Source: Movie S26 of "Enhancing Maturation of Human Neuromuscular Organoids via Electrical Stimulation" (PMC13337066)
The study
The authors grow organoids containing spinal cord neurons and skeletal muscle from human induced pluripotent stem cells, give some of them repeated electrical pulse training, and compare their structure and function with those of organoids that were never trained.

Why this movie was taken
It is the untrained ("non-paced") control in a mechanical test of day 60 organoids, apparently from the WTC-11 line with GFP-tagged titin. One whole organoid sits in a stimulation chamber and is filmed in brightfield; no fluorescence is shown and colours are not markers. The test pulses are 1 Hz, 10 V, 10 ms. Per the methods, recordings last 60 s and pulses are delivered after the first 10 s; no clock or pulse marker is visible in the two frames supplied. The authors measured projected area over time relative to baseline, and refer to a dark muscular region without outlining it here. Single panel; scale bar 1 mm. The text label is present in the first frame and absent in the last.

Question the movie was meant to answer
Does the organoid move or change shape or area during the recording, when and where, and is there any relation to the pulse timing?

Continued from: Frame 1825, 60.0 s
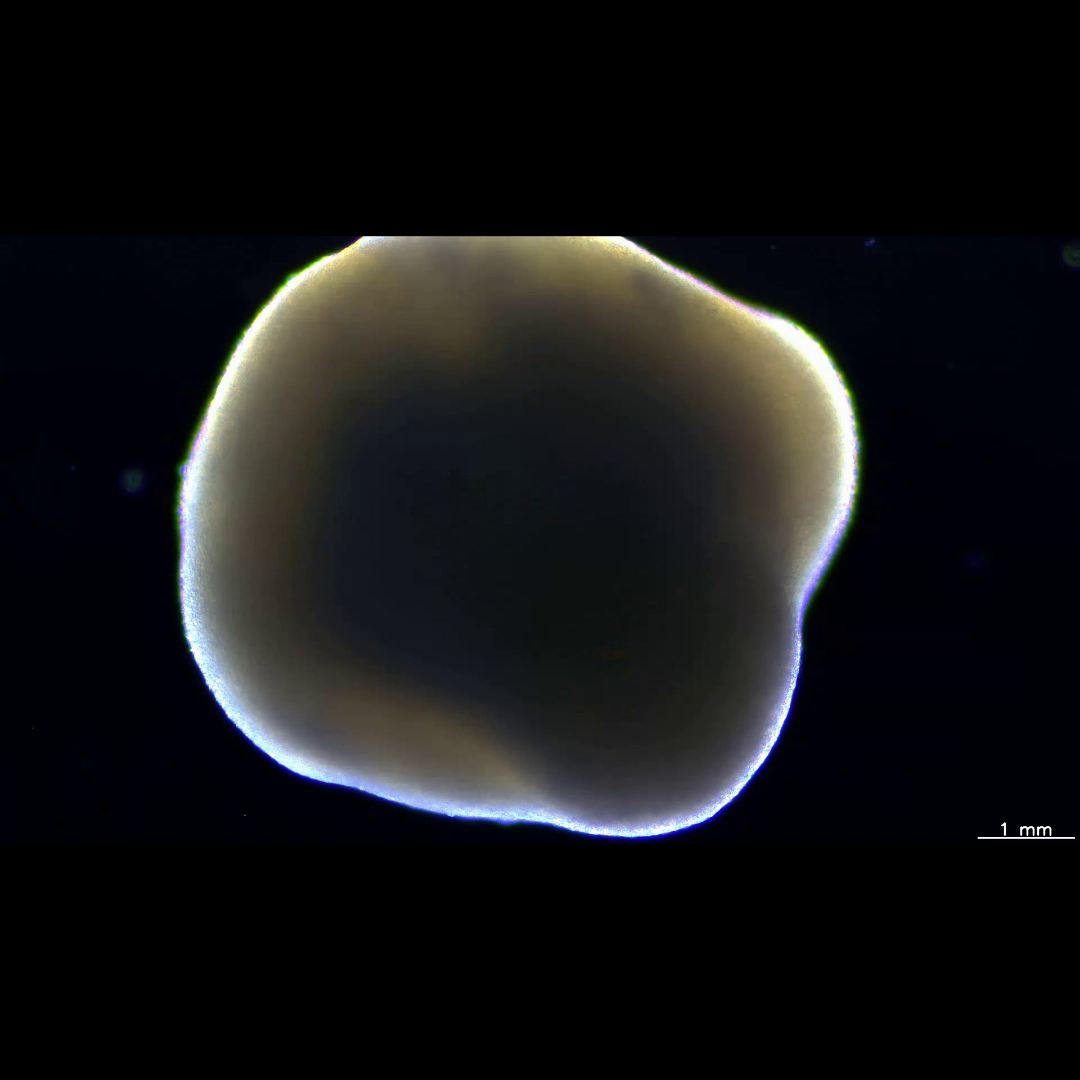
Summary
This organoid combines human spinal cord neurons and skeletal muscle. A field pulse can excite motor axons or muscle directly; calcium release then lets myosin shorten the sarcomeres, and calcium reuptake lets them relax.

The tissue rested, with its margin steady to within about 2 µm, until 10.4 s. As the stimulation label appeared, the flank around the indentation and upper dark lobe pulled in by about 50 µm, and the lower margin beside the pale tongue by about 40 µm. About 50 contractions then followed at close to 1 Hz to the end, none skipped. Each pulled the margin in over 0.3 to 0.4 s and released it over about 0.6 s. Twitches on the dark lobe fell from nearly 20 µm to about 10 µm. Relaxation was incomplete: the lobe rested about 30 µm inside its original outline at first and about 12 µm inside by 60.0 s. Untrained muscle is therefore excitable and contractile, but its effect on the whole body is small and local.

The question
The organoid does move, and it does so with the pulses. The movement starts within 0.13 s of the label and repeats at the stated pulse rate, with no such rhythm in the baseline; individual pulses are unmarked, so exact delays cannot be given. It is concentrated at two stretches of margin, on either side of the dark lobe, while the protruding lobe moves 2 to 3 µm and the opposite flank about 1 µm per twitch. Across the middle of the body, projected area fell by about 0.3% at the first pulses and was about 0.1% below baseline at the end, with the twitches superimposed. Total area cannot be measured because one edge lies outside the field.

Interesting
First, shortening persists between twitches and fades over tens of seconds. This could be residual active tension from slow calcium reuptake, or slow recoil of soft tissue; the offset is certain, its cause is not. Filming after the pulses stop, with and without a myosin inhibitor such as blebbistatin, would separate these.

Second, two stretches of margin contract in step while the lobe's tip between them barely moves, or bulges slightly in the strongest twitches. Fibres may span the dark tissue between the two, or separate bundles may be triggered together. The pale tongue's border is carried along with the lower margin. Confidence in the pattern is high, in the fibre layout low; titin-GFP imaging would test it.

Third, the route of excitation is open. In another untrained organoid from this study, electrically driven twitching continued, somewhat smaller, after curare was added, which suggests that direct muscle excitation contributes; the 10 nM dose may block transmission only partly. A dose series of curare on this response would tell. The two trained organoids filmed in the same test also show an abrupt pull followed by a regular rhythm near 1 Hz, so the contrast with training is one of degree, which single examples cannot settle.

